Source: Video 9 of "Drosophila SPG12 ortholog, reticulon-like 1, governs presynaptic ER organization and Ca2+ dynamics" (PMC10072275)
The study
The authors use Drosophila larvae to ask how removing Rtnl1, a tubular ER-shaping protein related to a human Hereditary Spastic Paraplegia gene product, affects the ER in motor nerve terminals and calcium in the cytosol, ER lumen and mitochondria during nerve activity.

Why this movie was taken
It is the wild-type control for ER calcium in Type Ib terminals (boutons), recorded at muscle 1 in dissected third-instar larvae. The cut nerve is held in a suction pipette and stimulated at 40 Hz; the stimulation period is marked "STIM" on the frames. Ib-GAL4 drives both markers in the motor neuron: ER-GCaMP6-210 (green), a sensor in the ER lumen that is brighter when calcium there rises, and tdTom::Sec61β (magenta), an ER membrane marker. Single panel with the two colours merged, live widefield imaging; the methods give 10 frames per second for ER recordings. The printed clock, in seconds, runs from 00:00 to 00:39. Scale bar 10 µm.

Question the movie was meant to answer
Does calcium in the ER lumen of a wild-type Type Ib terminal change with nerve stimulation, and if so in which direction, when, where and for how long?

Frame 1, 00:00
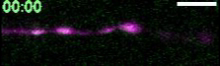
A motor neuron terminal lies at rest on its muscle, with its ER running as a continuous-looking network through a chain of boutons and the thin necks between them. Boutons are the swellings that release glutamate onto the muscle. Tdtom::Sec61β is strongest in swellings a few micrometres long and weaker in the connecting stretches, probably because boutons hold more ER in depth. Two boutons at one end are much fainter, from less ER or from lying out of focus.

In neurons generally, SERCA pumps load the ER lumen with calcium to levels far above the cytosol, while IP3 and ryanodine receptors can let it out. During firing, action potentials open voltage-gated channels and calcium floods the cytosol. The ER could then take up the excess and fill, or release its store and empty. Stimulating the cut nerve at 40 Hz tests which dominates, free of central drive.

No STIM label is present, so this is the unstimulated baseline. ER-GCaMP6-210 gives a modest signal, visible as paler patches within the brighter boutons and faint specks in the axon-like stretch. The lumen therefore has a detectable resting signal, but one frame cannot give its absolute calcium: local brightness also depends on sensor amount and ER volume.

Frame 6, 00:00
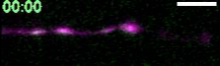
The resting terminal holds its ER calcium steady over this fraction of a second, with the nerve still unstimulated. ER-GCaMP6-210 remains modest and keeps its place within the brighter boutons. It flickers slightly in the bouton nearest the axon-like stretch, but the flicker goes up and down between neighbouring frames without a trend, so it is no evidence of calcium entering or leaving the lumen. Tdtom::Sec61β shows the same ER distribution through boutons and necks, with no sign that the network is being rearranged.

A flat luminal signal would be expected if SERCA uptake roughly balances passive leak through the ER membrane, though this movie cannot show either flux. This short stretch sets the noise level: a response to stimulation will have to exceed this flicker and persist across frames. The two faint boutons give too little sensor signal to judge.

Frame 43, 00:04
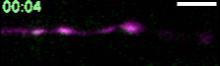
The unstimulated terminal shows no sign of its ER filling or emptying by itself over these four seconds. No STIM label has appeared. ER-GCaMP6-210 loses roughly a tenth of its starting signal, mostly in the first two seconds, but tdTom::Sec61β also loses several per cent and the sensor background falls too. A loss shared by a calcium sensor and a calcium-insensitive membrane marker is probably early fading rather than calcium leaving the lumen. The narrow stretch leading into the largest bouton follows the same course, so it is not a separate emptying store.

No bouton shows a spontaneous rise that lasts or spreads along the ER. That fits a motor axon cut off from central drive, although brief or small luminal changes could be hidden in this noise. The ER membrane also keeps its layout through boutons and necks. Because the early drift is downward, a later rise is unlikely to be its continuation.

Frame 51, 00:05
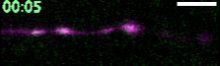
The terminal's ER calcium remains at its resting level through the fifth second, still before any STIM label. ER-GCaMP6-210 rises and falls slightly in the small swelling nearest the axon-like stretch and in the bouton beside it, but neither keeps a gain or loss, and tdTom::Sec61β holds the same layout along the chain.

The small swelling keeps more sensor signal relative to ER membrane than the largest bouton does. Because that difference persists, it is probably a standing property of each site, such as how much luminal sensor it holds per membrane or its resting calcium, rather than a passing calcium event. ER-GCaMP6-210 was built with low affinity, around 210 µM, to suit the high calcium of the ER lumen, so in principle it can report both filling and emptying. The dim resting signal in this terminal, however, makes a fall harder to detect than a rise.

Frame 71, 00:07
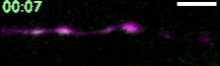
The terminal still holds its resting ER calcium through the seventh second, with no STIM label and no bouton gaining or losing ER-GCaMP6-210 signal in a way that lasts. The small swelling nearest the axon-like stretch and the bouton beside it brighten and dim from frame to frame without a trend. The ER membrane keeps its layout, so the terminal has not moved.

In both of these swellings the sensor signal tends to sit along one edge of the tdTom::Sec61β signal, on the same side each time. This could suggest a calcium-rich part of the ER, but a small misalignment between the two channels would look the same, so it should not be read as a separate store. The two faint boutons remain too dim to judge. About seven seconds of baseline now show no lasting spontaneous filling or emptying large enough to detect.

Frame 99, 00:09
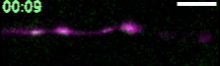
The terminal's ER calcium stays at rest through the ninth second: no STIM label has appeared, and no bouton gains or loses ER-GCaMP6-210 signal beyond the flicker already seen. The small swelling nearest the axon-like stretch still has the most sensor signal relative to tdTom::Sec61β, which supports the earlier reading that this is a standing property of the site. The largest bouton, with plentiful ER membrane, also shows no lasting rise.

Both markers have settled after their early fall; over the last few seconds the sensor is nearly level and the membrane marker loses only a per cent or two. Fading is therefore too slow here to hide a sizeable change in luminal calcium, and the steady ER layout rules out obvious movement. With no nerve stimulus, the store probably sits near a balance of SERCA uptake and leak, and any later change can be compared bouton by bouton with this resting level.

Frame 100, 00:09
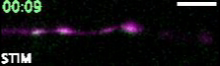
The nerve stimulus has now begun, but the terminal's ER has not yet changed its luminal calcium detectably. STIM appears while the clock still reads 00:09, yet ER-GCaMP6-210 stays within its resting flicker in the small swelling nearest the axon-like stretch, in the bouton beside it and in the largest bouton.

At 40 Hz an action potential should arrive every 25 ms, so calcium is probably already entering the cytosol through voltage-gated channels, although this movie has no cytosolic sensor to show it. A lag in the lumen would make sense if SERCA has to pump in many spikes' worth of calcium before a low-affinity sensor brightens. An immediate, large release from the store is not evident, but a small fall could be missed in a single frame.

The swellings have not moved beyond their resting jitter and the faint boutons keep their ER membrane signal, so there is no sign of muscle contraction to disturb the comparison.

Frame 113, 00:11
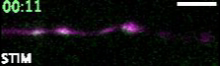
The terminal's ER starts to take up calcium within about the first second of nerve drive. ER-GCaMP6-210 is still near rest at the start of the train. By 00:11 it has begun to climb, first clearly in the bouton beside the small swelling, about a fifth above rest, and more weakly in the small swelling and the largest bouton. TdTom::Sec61β stays level or falls slightly in the same places, so the gain does not come from more ER entering focus. It is still close to the flicker of single frames, but it appears together in all three swellings.

Tens of action potentials have arrived by now, and no swelling shows a preceding fall, so there is no detectable emptying through IP3 or ryanodine receptors. A rise that lags the first spikes and builds along the chain together would fit SERCA loading calcium that enters locally in each bouton, rather than a wave spreading through the lumen. In earlier work on these motor neurons, luminal responses also showed no propagating wave (PMC7438849). The swellings have not moved measurably since stimulation began.

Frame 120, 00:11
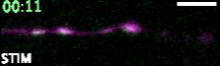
The terminal's ER is now clearly filling while the nerve is still being driven. By the end of the two-second train ER-GCaMP6-210 stands about a quarter to a third above its resting level in the small swelling, the bouton beside it and the largest bouton, and the narrow stretch leading into the largest bouton rises too. TdTom::Sec61β does not rise with it in these places. Even the two faint boutons begin to show sensor signal above their background, although their starting level was too low for the size to be trusted.

The direction is therefore uptake, with no emptying despite continued firing. SERCA is probably pumping in calcium faster than it leaks out while the spikes keep the cytosol loaded, though neither flux is reported here. Because the three swellings climb together and by a similar fraction, nothing shows that filling starts at one end of the chain or belongs only to the site that was brightest at rest.

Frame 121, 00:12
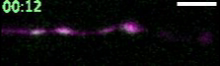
The nerve stimulus has just ended, and the terminal's ER comes out of it fuller than it went in. The STIM label is gone by 00:12 after about two seconds, roughly 80 action potentials at 40 Hz. ER-GCaMP6-210 remains about a third above rest in the small swelling, the bouton beside it and the largest bouton, with no drop as the train stops.

Cytosolic calcium probably begins to fall once firing ends, but SERCA could keep loading what remains, so the lumen may go on filling after the stimulus. Earlier recordings with this sensor in fly motor terminals found just such a lag: the luminal signal peaked five or more seconds after stimulation, while cytosolic calcium peaked early and decayed over several seconds (PMC7438849).

The swellings lie where they did before the train, so neither contraction nor relaxation of the muscle accounts for the gain.

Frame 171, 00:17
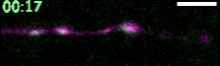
The terminal's ER goes on filling after firing has stopped, and then its boutons part ways. By 00:13 ER-GCaMP6-210 is about a third to a half above rest in all three swellings. The largest bouton keeps climbing to about two thirds or more above rest by 00:15 to 00:16. The small swelling and the bouton beside it instead give back part of their gain, falling by 00:16 to roughly 15% and 30% above rest. TdTom::Sec61β does not dip with them, so this is not the chain slipping out of focus.

The gain is spread through the depth of the largest bouton rather than confined to its edge; the edge merely looks palest because membrane marker is weakest there.

Continued filling after the spikes fits SERCA pumping in residual cytosolic calcium. The partial fall in the two smaller swellings could mean that leak or release briefly outpaced uptake there, for instance because less cytosolic calcium was left to pump, or that calcium moved along the continuous lumen. The movie cannot tell these apart.

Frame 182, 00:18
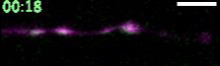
The terminal's ER stays above its resting calcium about six seconds after firing stopped, at the low point between its first gain and whatever follows. ER-GCaMP6-210 in the small swelling and the bouton beside it is still only about 20 to 35% above rest, slightly up on the second before, so their partial fall has stopped. The largest bouton eases a little, to about 60% above rest, and remains the fullest. TdTom::Sec61β changes by no more than a per cent or two in the three swellings.

Background sensor signal falls over this second, which can exaggerate the small loss in the largest bouton, but not the halt in the other two.

Uptake and leak are probably close to balance here, with most of the cytosolic load likely cleared. The swellings' different levels suggest that each bouton settles its own balance of pumping, leak and luminal volume, even though the ER looks continuous between them.

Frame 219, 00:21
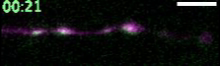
The terminal's ER fills a second time, seven to ten seconds after firing stopped. From about 00:18 to 00:21 ER-GCaMP6-210 climbs again in all three swellings: the small swelling passes about a third above rest, the bouton beside it reaches about half or more, and the largest bouton about three quarters. TdTom::Sec61β keeps slipping slowly down in these places, so the rise is not a brighter ER, and the sensor background stays low through most of it.

So late a rise is hard to explain by the spikes' own calcium entry alone. SERCA may still be outpacing leak, calcium may be evening out through the lumen from better-filled ER elsewhere in the axon, or calcium may be entering again across the plasma membrane. Nothing here separates these. A slow change of focus is a weaker possibility: the far faint bouton's ER membrane marker is edging upward, but in the largest bouton the marker stays level while the sensor rises.

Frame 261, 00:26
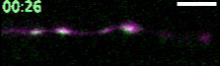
The terminal's ER completes its second filling and levels off about 12 seconds after firing stopped. Between 00:21 and about 00:24 ER-GCaMP6-210 rises to roughly half above rest in the small swelling, about two thirds in the bouton beside it and nearly double in the largest bouton, then stays there to 00:26. The two faint boutons, too dim to judge at rest, now give a visible sensor signal as well.

A low-affinity sensor should release calcium quickly, so slow sensor unbinding is unlikely to explain such persistence. More probably the lumen has kept calcium that SERCA took up, with leak and release channels returning it only slowly.

TdTom::Sec61β is fading in the axon-like stretch, the thin connecting stretch and the small swelling, by about a tenth so far, while it brightens slightly in the far faint bouton. This inflates the sensor's look against the membrane marker and hints at a slow focus change, but the sensor's own signal rises too, so fading does not create the gain.

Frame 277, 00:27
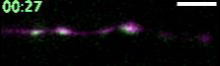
The terminal's ER holds its raised luminal calcium on a plateau about 15 seconds after firing stopped. ER-GCaMP6-210 stays roughly half above rest in the small swelling, about two thirds in its neighbour and nearly double in the largest bouton, varying between frames but with no sustained fall or further filling. The background sensor signal is lower than at 00:26 while the swellings keep theirs, so haze is not sustaining the plateau.

TdTom::Sec61β goes on fading slowly in the axon-like stretch and the small swelling. Some of the sensor's relative gain therefore belongs to bleaching or focus, but the largest bouton's membrane signal has changed by only a few per cent, so its gain is mostly a change in the lumen.

The lumen has now stayed raised for far longer than the stimulus lasted. Calcium-binding luminal proteins such as calreticulin probably help retain the load, with SERCA recapturing much of what leaks out, though neither is visible here.

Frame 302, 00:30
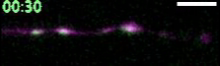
The terminal's ER keeps its raised calcium about 18 seconds after firing stopped, with no sign of recovery. ER-GCaMP6-210 in the small swelling, the bouton beside it and the largest bouton stays at the plateau reached by 00:24. The largest bouton dips by a few per cent for about half a second at 00:30, no more than its frame-to-frame flicker, and neither other swelling dips with it.

The swellings have not moved, and the ER keeps its layout through boutons and necks. TdTom::Sec61β continues its slow fade in the small swelling and axon-like stretch without the sensor following it down, which is further evidence that the two signals are independent.

A flat level this long after the train would need uptake and leak to be nearly equal at the higher luminal calcium. Net loss, if there is any, is too slow to show within these seconds. Earlier recordings with this sensor in fly motor terminals describe a slow return, in some cases over minutes (PMC7438849).

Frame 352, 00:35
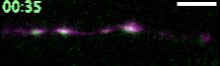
The terminal's ER still holds its raised calcium about 23 seconds after firing stopped. ER-GCaMP6-210 stays level in all three swellings through these five seconds, about half above rest in the small swelling, about two thirds in its neighbour and nearly double in the largest bouton. The brief dip in the largest bouton at 00:30 did not continue. The two faint boutons also keep more sensor signal than before the train, although it is too weak for its size to be trusted.

No decline is shared across boutons, so any net leak from the lumen is too slow to detect here. SERCA recapture probably keeps nearly matching leak.

TdTom::Sec61β has by now lost a fifth of its signal in the axon-like stretch and somewhat less in the small swelling, but has gained about a fifth in the far faint bouton. Fading alone would not brighten one end, so focus has probably shifted slowly along the terminal. That leaves the exact size of the gain uncertain, not its direction.

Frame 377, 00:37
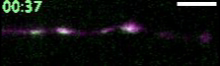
The terminal's ER still holds its raised calcium about 25 seconds after firing stopped. ER-GCaMP6-210 in the small swelling and its neighbour does not change measurably from 00:35 to 00:37. The largest bouton touches its highest level of the recording near 00:36, about twice its resting signal, then returns to its plateau; the excursion is small and coincides with a slightly higher sensor background, so it is no secure sign of fresh filling, nor its end a sign of recovery.

If leak were beginning to outpace SERCA throughout a continuous lumen, the swellings should decline together, and they do not. The swellings and their ER layout have not moved, and the store shows no abrupt release.

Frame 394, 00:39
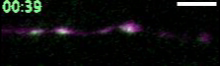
The terminal's ER nears the end of the recording with its raised luminal calcium still in place, about 27 seconds after firing stopped. ER-GCaMP6-210 remains on the plateau in the small swelling, its neighbour and the largest bouton, with small fluctuations but no trend, and tdTom::Sec61β shows the boutons staying in place.

Over the whole movie, the lumen fills in two steps. It begins within about a second of the drive, is a quarter to a third above rest when the train ends, and goes on rising briefly; after a partial fall in the two smaller swellings it climbs again to a plateau by about 00:24. Spike-driven calcium entry followed by SERCA uptake would explain the direction and the first step, with slow leak and luminal buffering probably retaining the load; the cause of the second step is open. No store release is visible.

Slow fading and a focus shift blur the exact size of the late plateau, but the first rise coincides with the train and is not shared by the membrane marker. The recovery time remains unknown.

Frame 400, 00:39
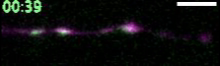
The terminal's ER does not change its luminal calcium detectably over this last half second. ER-GCaMP6-210 stays on its plateau in the small swelling and its neighbour. The largest bouton is a few per cent lower in the final frames, but its signal has dipped this far and returned before, and no frames follow to test it. The other swellings do not dim with it, so this is not a shared emptying of the store.

The recording therefore ends with no recovery, about 27 seconds after a two-second train. The best-supported reading is a luminal filling that starts during firing and outlasts it more than tenfold, probably by SERCA taking up calcium that entered during the spikes, with slow leak afterwards. The rise itself is well above the resting flicker in every bright bouton. Its absolute size in calcium remains unknown, because the sensor is not calibrated here and the movie's brightness scale is set for display.

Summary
A motor neuron's ER runs through its boutons and the necks between them. In neurons generally, spikes admit calcium to the cytosol, SERCA pumps some into the ER, and leak or release channels return it. Here, ER-GCaMP6-210 reports luminal calcium and tdTom::Sec61β shows the ER membrane.

From 00:00 to 00:09 the unstimulated terminal kept a modest luminal signal; after an early fade shared by both markers it was level. During the 40 Hz drive, about two seconds and 80 spikes from 00:09 until 00:12, the ER began to fill within roughly the first second and ended a quarter to a third above rest in all three bright swellings. Filling went on after the train. The largest bouton kept rising to 00:15 or 00:16, while the small swelling nearest the axon-like stretch and its neighbour fell partly back by 00:16. From about 00:18 all three rose again, to a plateau by about 00:24 that lasted to 00:39.

SERCA uptake followed by slow leak would explain the direction, but neither flux is visible. The ER kept its layout throughout.

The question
The movie answers most of it. Luminal calcium rises with stimulation; no fall is detectable. The rise starts during STIM, is clear by 00:11, and appears in all the bright swellings at nearly the same time, throughout each bouton rather than at an edge. The plateau is roughly half above rest in the small swelling, two thirds in its neighbour and nearly double in the largest bouton. It lasts to the end, about 27 seconds after firing stopped, so its full duration is unknown. The faint boutons also gain sensor signal, but from too low a start to size.

Comparing 00:09 with 00:11, 00:13, 00:16 and 00:24 shows this best. The membrane marker does not rise with the sensor in the bright swellings. It fades by about a fifth at the axon end and brightens by about a fifth in the far faint bouton, so fading and a slow focus shift make the late size uncertain, less so the first rise. These percentages are of display brightness, not calcium.

Earlier work with this sensor in fly motor terminals also found a rise slower than the cytosolic one, peaking five or more seconds after stimulation and sometimes returning over minutes (PMC7438849). In the companion movies, a wild-type Type Is terminal dips by roughly a tenth or more during the train and then rises without recovering, and an Rtnl1 mutant Type Ib terminal dips by about a tenth, so a dip of that size would have been detected here.

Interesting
1. The ER stays loaded more than ten times longer than the drive lasted, perhaps giving boutons a memory of recent firing. I am fairly confident of the persistence, less of its exact level. Longer recordings, unstimulated controls, SERCA block and simultaneous cytosolic calcium imaging would test it.

2. Filling comes in two steps in the smaller swellings, with a partial fall between, while the largest bouton climbs on through that fall. The fall could be leak, release, or calcium moving along the lumen, and the second rise could be redistribution or renewed entry; a pH effect on the sensor is also possible. The two steps are clear in this terminal, but it is one recording. Repeated trains, per-bouton traces, a pH-insensitive control and block of store-operated entry would separate these.

3. Sensor signal sits 0.1 to 0.5 µm to the same side of the membrane signal in each bright swelling, before and after the train alike. It could mark a luminal subdomain, but channel misalignment is more likely. Bead registration and confocal imaging with an inert luminal marker would decide.

